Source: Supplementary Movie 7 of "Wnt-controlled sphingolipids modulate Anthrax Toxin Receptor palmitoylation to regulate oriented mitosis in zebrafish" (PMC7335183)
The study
The authors film cell divisions in living zebrafish gastrulae and test whether Wnt signalling and sphingolipids, a class of membrane lipids, have a role in how divisions are oriented. Sptlc1 is a subunit of the enzyme that catalyses the first step of sphingolipid synthesis.

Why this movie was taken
It belongs to a series comparing sptlc1 genotypes and morpholino-injected embryos. From the order of the figure panels it is most likely a homozygous sptlc1 ug105 mutant (10-base deletion, premature stop codon), but the caption gives no genotype, so this is unsure. Dorsal epiblast cells at shield stage (about 6 h after fertilisation) carry histone H2A.F/Z-GFP, which labels chromatin (grey). Blue double-headed arrows mark division axes, judged from chromosome separation in anaphase. One panel; animal pole should be up, so the animal-vegetal axis is vertical. Confocal z-stacks were collected every 2 min according to the methods; no clock or scale bar is seen in the frames supplied.

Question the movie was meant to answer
How are epiblast divisions oriented relative to the animal-vegetal axis in this embryo?

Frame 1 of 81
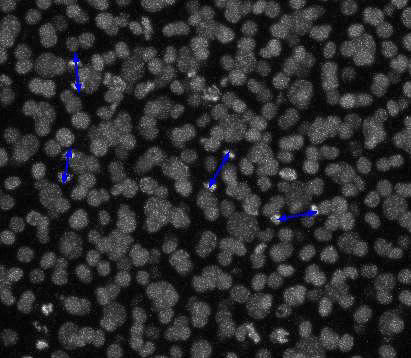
The dorsal epiblast of this shield-stage gastrula is a multilayered sheet of cells that will form ectoderm, and it keeps proliferating while gastrulation movements reshape the embryo. In mitosis, chromosomes condense, align and separate along the spindle axis, so the orientation of the spindle sets where the two daughters lie. In wild-type zebrafish, dorsal epiblast divisions are known to be biased along the animal-vegetal axis, a bias that depends on Wnt/planar polarity signalling. Sphingolipids could plausibly matter by organising Wnt receptors at the plasma membrane; if this is the sptlc1 mutant, as seems likely, the movie tests whether that bias survives.

The tissue is cycling asynchronously. Most cells are in interphase, their H2A.F/Z-GFP chromatin diffuse in rounded nuclei; the larger, dimmer nuclei probably belong to enveloping-layer cells overlapping the epiblast in depth. Four cells are in anaphase, with two compact, bright chromatid sets at opposite ends of each arrow. Two of them divide nearly along the animal-vegetal axis, one is tilted roughly 30°, and one lies almost perpendicular to it. Several unmarked cells also hold condensed chromatin. Steep edge-on plates at the animal and vegetal margins are in metaphase. At one vegetal lateral corner, two compact clumps lie almost along the animal-vegetal axis on either side of a small plate, spaced like the marked late-anaphase pairs, so they may be a finished axial division flanking another mitotic cell. Nothing here is clearly apoptotic. Four axes show a mixture, too few to establish a bias.

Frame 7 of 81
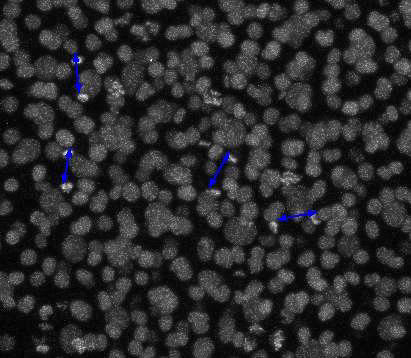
Three unmarked epiblast cells enter anaphase while the four marked ones finish separating. A steep plate at the animal edge, a tilted vegetal plate and the small plate at the vegetal lateral corner each loosen and split into two chromatid sets within two or three frames; the two compact clumps flanking the corner plate keep their spacing and dim, as expected of daughters from an earlier, unmarked axial division. In the two marked cells dividing nearly along the animal-vegetal axis, spindle elongation drives the H2A.F/Z-GFP-labelled sets further apart, by roughly half again. The tilted and near-perpendicular pairs were already well separated and hardly widen, so they are probably in late anaphase. All four axes hold their angles to within about 10°, and the pairs slide off their fixed arrows, mostly vegetally, as the tissue or embryo shifts.

The marked sets stay condensed throughout. In early zebrafish blastulae the whole passage from metaphase to the next interphase takes about 8-10 min (PMC4351100), so 12 min of condensed anaphase chromatin would be unusually long and the frames are probably closer together than 2 min. Other nuclei near the marked pairs brighten and become mottled, consistent with chromosome condensation. No new axis is marked, so the evidence on orientation bias is unchanged.

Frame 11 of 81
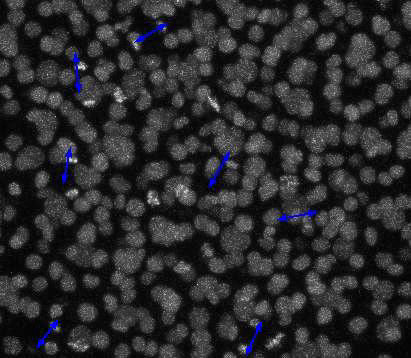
A second set of epiblast cells is passing through anaphase as the first leaves mitosis. Three new divisions are marked, roughly 25°, 40° and 60° from the animal-vegetal axis. Of seven axes so far, four lie within about 30° of it, which hints at a bias but cannot rule out random orientation.

In the earliest pairs, chromatid sets no longer move apart, so spindle elongation has ended. The tilted and near-perpendicular pairs have faded, probably as chromatin decondenses, although drift out of focus would look similar.

Chromosomes in a central animal-side cell gather from a mottled cluster into a tight metaphase plate seen edge-on, predicting an oblique division. Beside the new vegetal pair, another plate appears to turn by about 40°, bringing its inferred spindle closer to the animal-vegetal axis. Cortical pulling on astral microtubules commonly drives such rotation, but tissue movement or tilt in depth could contribute. Two more central nuclei have brightened and clumped, entering mitosis.

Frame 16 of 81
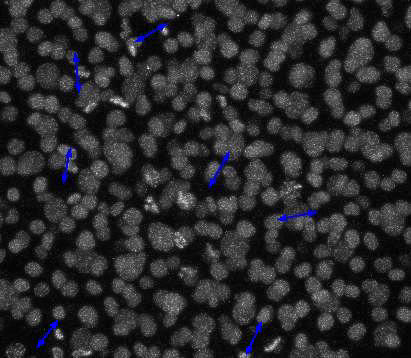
Epiblast spindles are still being positioned in metaphase cells, and they turn in opposite directions. In an unmarked cell near the animal side, beside one of the first axial pairs, clumped chromosomes gather into a tight plate that turns progressively from steep to shallow by about 40°, bringing its inferred spindle closer to the animal-vegetal axis. At the animal edge, a fainter plate does the reverse, swinging from oblique toward steep and carrying its spindle toward transverse. Cortical pulling on astral microtubules is a likely cause, although cell movement could contribute. The vegetal plate seen earlier wobbles by about 15°, and a second vegetal plate lies nearly crosswise at the edge of the field, predicting an axial division.

The oblique animal-side plate enters anaphase: it loosens, broadens and resolves over about three frames into two faint bright bodies on either side of its former face. Several central nuclei remain clumped or are newly condensing. Chromatin in the first vegetal-side daughters is dimming and rounding, consistent with nuclear re-formation. No axis has been added, leaving the seven-axis tally unchanged.

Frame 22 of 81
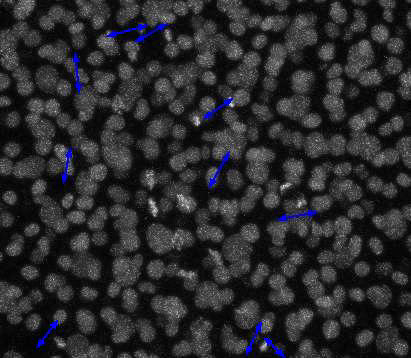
Three more epiblast cells commit to anaphase, and none divides close to the animal-vegetal axis: their marked axes lie about 47°, 56° and 75° from it. That leaves four of ten within 30°, weakening the earlier hint of a bias, though the sample is still small. In the central animal-side pair, spindle elongation carries the compact chromatid sets further apart, continuing the anaphase begun earlier. The animal-edge plate that had swung steep splits across its face to give the most transverse of the three, so its turn away from the axis set its division. The vegetal plate also splits across its previous face, so its last metaphase angle roughly predicted the division; its earlier turn left the spindle oblique.

Lateral to the central cells, a mottled chromosome mass abruptly resolves into two separating bright bodies about 40° from the animal-vegetal axis, a clear but still unmarked anaphase. One central cluster tightens into a steep plate, predicting a nearly transverse division, while a more vegetal one flattens toward an axial division. The animal-side plate that had rotated broadens and fades without visible separation, either tilting in depth or starting anaphase, so its predicted axial division remains unconfirmed.

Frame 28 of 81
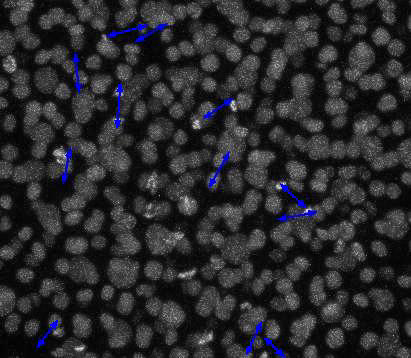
Another epiblast division falls almost on the animal-vegetal axis, within about 5°. The animal-side metaphase plate that had rotated splits along the direction it predicted, and its two dim chromatid sets move steadily apart over about five frames before the axis is marked, so this turn toward the axis did set the division. The lateral anaphase is also marked, at about 47°. Five of twelve axes now lie within 30°, still too few to separate a weak bias from random orientation.

In the lateral cell, the chromatid sets move roughly 60% further apart, quickly at first and then slowing to a plateau along a steady axis. This fits spindle elongation reaching its limit.

The central, more vegetal flattened plate holds its orientation without splitting, probably awaiting spindle-checkpoint release. The steep central plate broadens, which could be tilting or early anaphase. Chromatin brightens and clumps in a cell beside one of the first axial pairs, indicating mitotic entry.

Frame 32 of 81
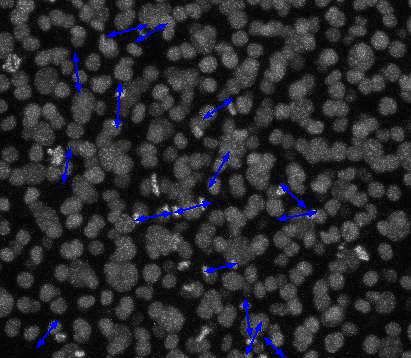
Four more epiblast divisions enter the count, and they point opposite ways: three in the central tissue lie 75-80° from the animal-vegetal axis, while a vegetal one lies within about 10° of it. Six of sixteen axes are now within 30° and six are beyond 60°, so no animal-vegetal bias is evident, though the sample remains small.

The steep central plate splits into two parallel chromatid sets that move apart transversely, so its broadening was early anaphase. Its neighbour's clumped chromatin separates almost in line with it; shared local tension or shape could align such neighbours, but chance suffices.

The flattened vegetal plate thickens, then resolves into two bodies on either side of its former face, an unmarked, nearly axial anaphase matching its predicted direction. In the central animal-side cell above the transverse pairs, a mottled cluster congresses into a thin, steep plate, predicting another transverse division. A nucleus near the animal-side lateral edge holds a ring of condensed chromosomes, probably prometaphase or a plate seen face-on.

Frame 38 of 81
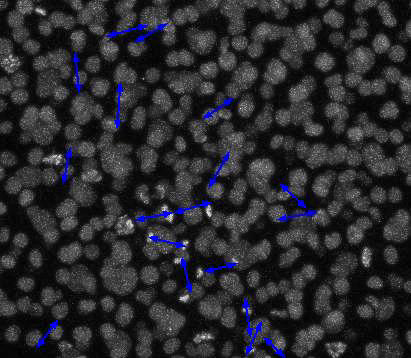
The epiblast keeps dividing in both directions at once. Two new axes are marked: the flattened vegetal plate's anaphase, about 15° from the animal-vegetal axis, and a nearly transverse division just animal to it, at about 76°. In the first, the chromatid sets jump apart and then nearly stall, as in the lateral pair earlier; in the second, they emerge close together and separate more gradually. The transverse one was not predicted by its plate, whose last clear tilt implied a spindle about 30° off the axis, so the spindle turned near anaphase onset or the plate was tilted in depth. Seven of eighteen axes now lie within 30° of the animal-vegetal axis and about seven beyond 60°, close to the six each expected from random planar orientation.

The thin central plate broadens, fades and resolves into two parallel chromatid sets, an unmarked transverse anaphase matching its predicted axis. An unmarked vegetal plate meanwhile turns by roughly 40-50° to lie crosswise, and a mottled cluster beside an early axial pair flattens into a similar plate; both predict axial divisions. A lateral plate turns the other way, from about 40° to nearly parallel with the axis, so its spindle moves toward transverse. Spindles can therefore still reorient here, without converging on one axis.

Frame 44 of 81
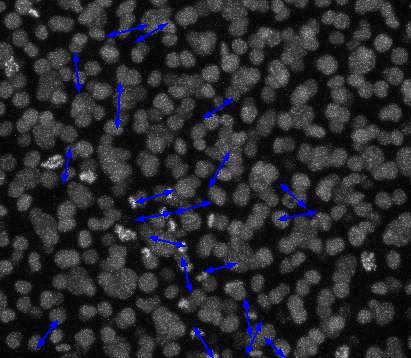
Two more metaphase plates predict their own divisions. The central transverse anaphase, now marked about 72° from the animal-vegetal axis, nearly doubles its chromatid separation within two frames and then plateaus, as rapid spindle elongation reaches its limit. The crosswise vegetal plate broadens, blurs and resolves into two bodies along an axis about 30° off animal-vegetal, close to its predicted direction.

Seven of twenty axes now lie within about 30° of the animal-vegetal axis and about eight beyond 60°, still as expected from random orientation. Five of the transverse divisions are close neighbours, so a shared local influence such as tissue tension is possible and they may not be independent samples.

The plate beside an early axial pair turns by about 30° over two or three frames and then holds, shifting its predicted spindle from axial to about 30° off the axis, while chromatin in an adjacent cell brightens and clumps, indicating mitotic entry. The steep lateral plate broadens into a mottled patch without separating, perhaps tilting in depth, so its transverse prediction is now doubtful. Chromatin in several earlier pairs dims, consistent with decondensation.

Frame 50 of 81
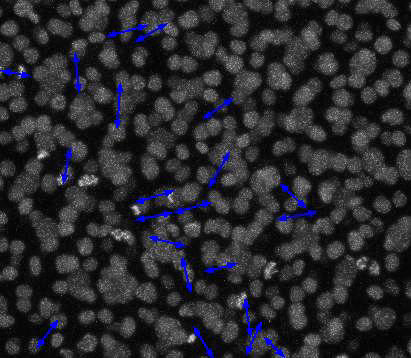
The transverse class of divisions gains one more. A mottled cell at the lateral, animal-side edge enters anaphase and is marked about 78° from the animal-vegetal axis, although its second chromatid set is barely visible at the field edge. Seven of twenty-one axes now lie within 30° and about nine beyond 60°, still without an animal-vegetal bias.

Two unmarked anaphases also begin. The plate beside an early axial pair, which had turned and then held, splits into bodies that move steadily apart along an axis about 34° off, close to what its last angle predicted. On the opposite lateral side, the steep plate that had broadened into a mottled mass resolves into two sets roughly 70° off, so its transverse prediction held and the broadening was probably tilt in depth.

A central-vegetal nucleus condenses and congresses into a steep, tilted plate within about five frames, predicting another oblique-to-transverse division, while its vegetal neighbour brightens into mitosis. Parallel central chromatid sets fade and round, consistent with nuclear re-formation, but the transverse pair just animal to them stays condensed.

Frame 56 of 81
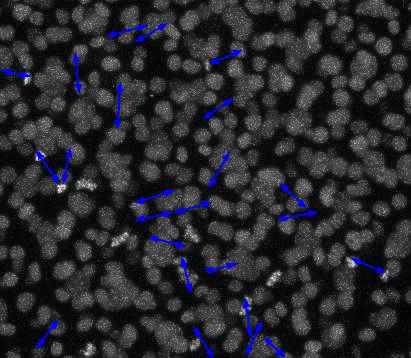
Three more axes enter the tally, about 34°, 66° and 67° from the animal-vegetal axis. Seven of twenty-four now lie within 30° and about eleven beyond 60°, against eight each expected if random. There is still no animal-vegetal bias, and the slight transverse excess is within chance. Two arrows confirm the anaphases seen earlier; the third marks a faint animal-side pair whose chromatid sets are hard to follow. In the lateral pair, spindle elongation more than doubles the separation over about three frames, then reaches a plateau.

Two unsplit spindles are reorienting. The steep central-vegetal plate compacts and swings, with wobble, toward a shallower tilt, so its predicted division shifts from near-transverse to oblique. A plate in another central cell turns about 50° through crosswise, so its spindle swings from near-axial to about 35° off on the other side. Rotation is therefore active here but not consistently directed toward the animal-vegetal axis. The crosswise lateral plate keeps its axial prediction. One central cell condenses further and begins to form a steep plate, and a vegetal cell newly enters mitosis.

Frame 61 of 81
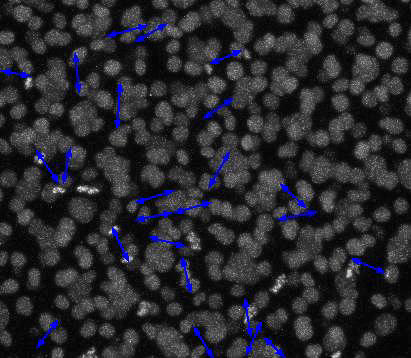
One more epiblast cell divides obliquely toward the animal-vegetal axis, about 27° from it and within roughly 10° of what its metaphase plate predicted. The central plate blurs, resolves into two chromatid sets, and nearly finishes separating within about three frames before plateauing, as spindle elongation reaches its limit. Eight of twenty-five cumulative axes lie within 30° and eleven beyond 60°, against about eight each expected if random, so there is still no axial bias. One nearly transverse mark disappears, but its division was real as scored, so I keep it in the tally.

The crosswise lateral plate tightens and keeps its axial prediction. The central-vegetal plate swings shallower and back without splitting, suggesting spindle wobble rather than sustained reorientation. The steep central plate broadens, either tilting or starting a nearly transverse anaphase. Condensed bodies now flank the faint animal-side mark more clearly, supporting that axis, while chromatin in a more vegetal cell brightens and clumps into mitosis.

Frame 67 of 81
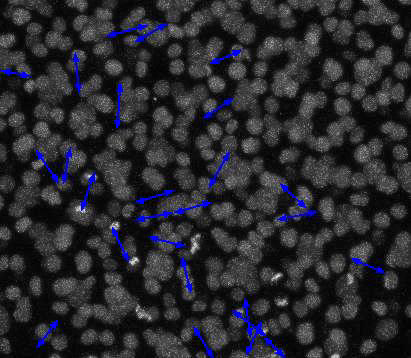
Epiblast spindles can still shift as anaphase begins, and this time one ends closer to the animal-vegetal axis than its plate predicted. The central-vegetal plate wobbles between about 30° and 50° from the axis, thickens, then resolves into two chromatid sets that keep moving apart, roughly 14° off axial and not yet marked. Its last clear tilts implied a spindle about 40° off, so it either turned further near the split or the plate was tilted in depth. Cortical pulling is plausible, but tissue movement could contribute.

The crosswise lateral plate divides much as predicted, marked about 20° off the axis. The mottled vegetal cell beside an earlier axial division resolves into an oblique pair, marked at about 55°. Nine of twenty-seven marked axes lie within 30° and eleven beyond 60°, against nine each if random, so no axial bias has emerged.

The steep central plate remains unsplit, so its broadening was not anaphase. Chromatin in several earlier pairs dims and rounds, consistent with nuclear re-formation.

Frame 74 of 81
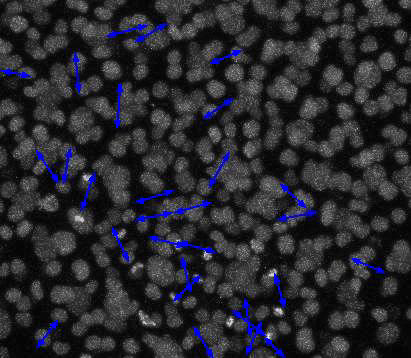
Three more epiblast divisions join the tally, and they again point in different directions, at about 16°, 43° and 72° from the animal-vegetal axis. The central-vegetal anaphase is now marked: spindle elongation widens its chromatid separation by roughly half within about four frames and then stalls, with the axis holding steady.

The steep central plate broadens, opens in the middle and splits transversely as its orientation predicted, lying end to end with an earlier transverse division. That strengthens the local clustering of transverse axes, so shared tension or cell shape is possible but untested. The oblique pair appears beside an earlier axial division as two parallel chromatid sets that gradually separate; its metaphase plate was not clearly followed.

Ten of thirty axes now lie within 30° and twelve beyond 60°, against ten each if random, so an animal-vegetal bias remains undetected.

A ragged vegetal chromosome mass stays unsplit, probably still aligning or awaiting checkpoint release. Chromatin in the earlier 27° pair dims and rounds, consistent with nuclear re-formation.

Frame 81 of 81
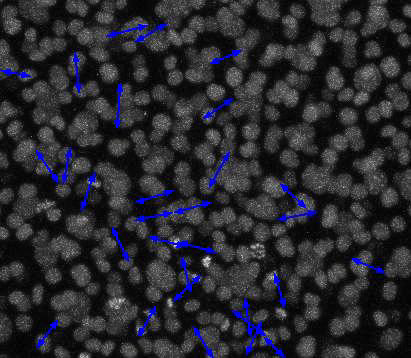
The last marked division belongs to the ragged vegetal chromosome mass. It compacts into a tilted plate, loosens into a speckled cluster, then separates along an axis about 30° from animal-vegetal, in the direction the plate predicted. About twenty frames passed between its condensation and its split, as in several other cells here, so nothing suggests that it was held up.

The tissue keeps cycling. A central cell's chromatin condenses into a ring of separate clumps, typical of prometaphase. A lateral nucleus condenses into a wispy, near-crosswise band, which predicts an axial division if it is a plate. Condensed chromatin also appears over a large dim vegetal nucleus, probably a cell at another depth entering mitosis. The earlier 20° pair fades, most obviously its vegetal set, consistent with decondensation or loss of focus.

The final tally is ten or eleven of thirty-one axes within 30°, as one lies on the boundary, and twelve beyond 60°, against about ten each if random. This embryo therefore shows no detectable animal-vegetal bias. In two other movies of the same series, scored in the same way, none of about 80 axes lies beyond 60°, so the spread here is not a limit of the method. That fits a loss of Wnt-dependent spindle orientation, but the genotype is unconfirmed and one embryo cannot establish the cause.

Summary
Epiblast cells multiply while the gastrula reshapes, and each spindle's orientation decides where the daughters lie. Over 81 frames, cells entered mitosis asynchronously. H2A.F/Z-GFP chromatin condensed, congressed into a plate, split about twenty frames after condensing in the cells followed, and later dimmed as daughter nuclei probably re-formed. At the nominal 2 min per frame that would be 40 min before anaphase; in early zebrafish blastulae, metaphase to the next interphase takes only about 8-10 min (PMC4351100), so the real interval is probably well under 2 min. Spindle elongation usually separated chromatids over about three to six frames and then plateaued.

Frame 1 already held two near-axial, one tilted and one near-transverse anaphase. Three more divisions, 24-61° off the axis, were marked by frame 11, three oblique-to-transverse ones by frame 22, and a central group of transverse divisions with axial ones nearby by frame 38. Mixed axes continued through frames 61 and 81. Several plates turned before anaphase, and most then followed the axis they predicted to within about 15°; at least two did not (frames 32-38 and 64-67). Known pathways set such axes through cortical cues that pull on astral microtubules; neither the cues nor the microtubules are labelled here.

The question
Epiblast divisions in this embryo show no detectable bias toward the animal-vegetal axis. Of 31 marked axes, 10-11 lie within about 30° of it, 8-9 between 30° and 60°, and 12 beyond 60°; random planar orientation predicts about ten each, and the distribution does not differ from uniform. Frame 38 shows axial and transverse anaphases side by side, and frame 81 shows nearly the whole set, apart from one transverse mark removed at frame 58.

Supplementary Movies 5 and 6 of the same series give a strong contrast: of about 40 marks in each, none lies beyond 60° and the median is about 20°. The same assay therefore detects a bias when one is present. Their genotypes are not known to me, so they are comparisons rather than confirmed controls.

The movie answers its descriptive question clearly, though a weak bias could hide in this sample, tilt in depth is not measured, and at least one near-axial pair already separated in frame 1 was never marked. It only partly addresses the study: the genotype is unconfirmed, and there is no Wnt or lipid readout.

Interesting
First, transverse divisions cluster in the central tissue (frames 32-74), several nearly end to end. Shuffling the angles among positions gives as much clustering only about 2% of the time, although the test was chosen after seeing the pattern. Neighbours may share tension or cell shape that orients spindles when a global cue is weak. Confidence is low to moderate. Membrane labelling, laser ablation to relax tension, and spatial statistics across embryos would test it.

Second, plates turn by about 30-55° in metaphase, without a consistent direction: an animal-side plate turns toward axial and divides there (frames 12-28), while an animal-edge plate (frames 13-20) and a lateral plate (frames 32-38) turn toward transverse. The authors' supplement describes directed rotation toward the axis in wild type and random fluctuation in wnt5b morphants; the mixture here is closer to the second. Spindle-rotating machinery may remain active while its directional cue is weak. Confidence is moderate for turning, low for cause. Labelled spindle poles in 3D, with dynein inhibition in mutants and wild type, would separate rotation from tilt.

Third, one animal-side lateral region gains no marked division, and no clearly condensed chromatin appears there in frames sampled across the movie, while other regions gain many. Its cells may differ in cycle timing, or the imaged depth may differ. Confidence is low. A FUCCI cell-cycle reporter and full-depth counts would distinguish these.

